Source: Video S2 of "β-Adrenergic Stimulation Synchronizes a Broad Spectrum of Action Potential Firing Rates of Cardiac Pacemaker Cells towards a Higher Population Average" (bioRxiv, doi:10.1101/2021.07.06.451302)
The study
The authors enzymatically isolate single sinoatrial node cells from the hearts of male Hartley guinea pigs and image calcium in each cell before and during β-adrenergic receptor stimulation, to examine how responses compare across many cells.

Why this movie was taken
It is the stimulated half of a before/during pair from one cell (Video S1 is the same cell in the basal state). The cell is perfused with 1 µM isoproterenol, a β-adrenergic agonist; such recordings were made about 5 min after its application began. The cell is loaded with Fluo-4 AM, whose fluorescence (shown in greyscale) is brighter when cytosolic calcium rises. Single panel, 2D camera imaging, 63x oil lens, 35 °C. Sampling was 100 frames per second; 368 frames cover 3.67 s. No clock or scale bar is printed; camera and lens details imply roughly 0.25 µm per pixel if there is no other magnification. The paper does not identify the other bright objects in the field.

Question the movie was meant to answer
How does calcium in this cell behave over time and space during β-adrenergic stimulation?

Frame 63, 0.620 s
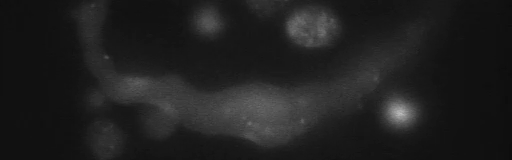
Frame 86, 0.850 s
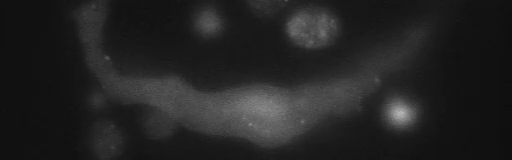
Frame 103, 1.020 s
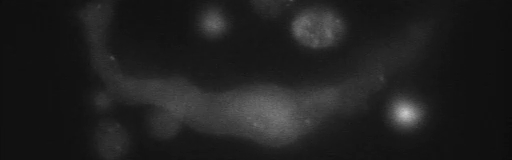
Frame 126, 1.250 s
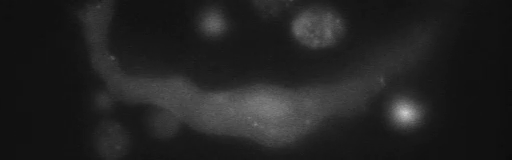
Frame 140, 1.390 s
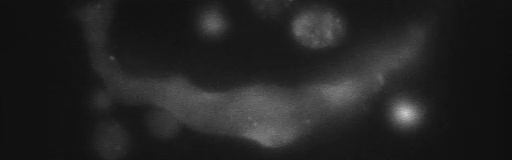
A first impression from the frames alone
A recurring early class of local releases, about 0.12-0.17 s after the upstroke, separate from the late pre-beat releases. Seen: small rises against a falling background at about 0.390-0.430, 0.830, 1.190-1.250, 1.560, 1.870-1.920, 2.230-2.310, 2.650-2.690 and 3.400-3.430 s, and more faintly at 3.030 s. A quieter period usually follows before late-diastolic release resumes. Known: local releases in pacemaker cells are usually described in late diastole, after SR refilling and receptor recovery. Inference: under isoproterenol some clusters recover in well under half a cycle, so release may come in two temporal groups. Clusters that failed to fire during the action potential could be the early responders, since they would not be refractory.

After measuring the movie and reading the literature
Early re-release of calcium during each beat's decay
In one stimulated heart pacemaker cell, small patches of calcium release appear about 0.12-0.19 s after 8 of 9 beats, then release almost stops until shortly before the next beat; about half of the early patches (10 of 18) had been unusually active just before that beat.

The mechanism cannot be tested here: there is no voltage record, no L-type block and no second clean cell. What can be counted follows.

A pacemaker cell releases calcium in a whole-cell burst with each action potential and in small local patches (LCRs) usually emphasised late in the pause before the next beat. The first reader noted earlier patches while the burst is still fading. They are there, in 8 of 9 beats of this one cell at the main threshold.

Most start 120-180 ms after the upstroke, on the concave edge, the convex edge or near the nucleus. Detection found 17 onsets in 54 frames in that window, 1 in 72 frames at 190-269 ms, then a climb towards the next beat; the pattern holds at all four thresholds. The thick middle is mostly still by then, though beats 1 and 4 keep slow offsets. Rises before about 120 ms, mainly on the right arm, are motion or focus.

The early patches ride on a whole-cell shoulder that also appears away from any patch and ends as they end. Nor are the classes fully separate: one early release at 1.55 s crawls along the edge into the large pre-beat release.

Why do some sites fire early? The reader proposed clusters that failed to fire in the action potential. Site peaks are slightly lower (11 of 18), but 12 of 18 sites rose earlier than usual, which disfavours failure. On average, early sites had more calcium release just before the beat than the same sites in other beats (p about 0.001) and than other sites in that beat. Yet only 10 of 18 events show this; 7 go the other way and 1 ties, and about six strong events carry the mean. Some strong pre-releases gave no early event. The test was devised after seeing the data. So local recovery running ahead may explain about half of the events; late triggering during the shoulder may explain the rest.

Before drug, the same cell shows few early events (1-4 in 7 beats). A second stimulated cell, S8, shows the shoulder and weak early rises, partly motion, and its pre-beat test is null. S3 and S4 show no credible early class.

The paper plots the shoulder (Fig. 1A,B; Fig. 2) without comment in the text read and reports only mean LCR period. Early LCRs are established in rabbit pacemaker cells (PMC3695077), and late sparks at short-latency sites in ventricular cells (PMC5796647). What remains new is narrow: the two-window timing in this stimulated cell and a partial link to pre-beat release.

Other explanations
1. Late triggering during the action-potential plateau/repolarisation by L-type openings or still-raised cytosolic Ca2+, about 30%. For: events stop as the whole-cell shoulder ends, event-free pixels share it, and it can cover the 7-8 of 18 events without pre-release. Against: does not by itself predict the pre-beat link. Needs voltage and late L-type block; not possible here.
2. Ordinary early LCRs from one broad distribution, about 15%. For: known in rabbit cells. Against: near-silent gap at 190-269 ms (1 onset in 72 frames), in one cell only.
3. First reader's version, clusters that FAILED to fire in the beat, about 10%. For: site peaks are slightly lower than in other beats (mean -7 grey levels, p about 0.03; 11 of 18 lower). Against: sites rise earlier rather than later in 12 of 18, and their mean amplitude percentile within the cell is about 0.5; release before the beat also explains low peaks.
4. Motion, focus or display artefact for events after +12 frames, about 5%. Against: local, different sites each beat, some travelling, mostly sub-pixel motion. It does explain right-arm rises before +12.

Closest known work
NEAREST: PMC3695077 (Monfredi 2013, opened), rabbit pacemaker cells, 2D camera, basal: LCRs begin on the descending transient at about 50% of the cycle; 53% are 'early' (before the nadir), smaller and shorter. Same: early LCRs in decay. Left as new: a near-silent gap between two windows, under isoproterenol, and a partial site-by-site link to pre-beat release (one cell).
PMC5796647 (Fowler 2018, opened), rabbit ventricular cells: 'late Ca2+ sparks' in the falling transient from sites not activated or recovered early; such sites have SHORTER transient latency; ripples propagate. Very close in mechanism; no spontaneous pre-beat release there.
PMC5612473 (Sirenko 2017, opened in part): guinea-pig pacemaker cells with 1 uM isoproterenol, LCR-period distribution shifted left; no separate early class in passages read.
PMC5500000 (opened in part): software that outputs early or late LCR relative to nadir.
PMC7007549 (abstract only): late sparks in failing heart cells.

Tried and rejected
Events before +12 frames (moving or refocusing arm; S4 hits at two fixed sites): motion. S1 hits near y80 x170: a bright bead jittering beside the cell. Early events as only a global shoulder: rejected for the clear events, which rise in absolute terms. Failed-firing hypothesis: first check mixed, then mostly disfavoured. Fully separate classes: rejected; the beat-4 event from frame 156 travels along the edge and leads into the pre-beat release at frames 166-175. Pre-release as a rule for all early events: rejected (7 of 18 lower, 1 tied; S8 null). S6 analysis discarded. The last script failed at S4's permutation test and did not reach S3. Not run: motion-corrected re-detection, injected-event sensitivity, per-site interval test.

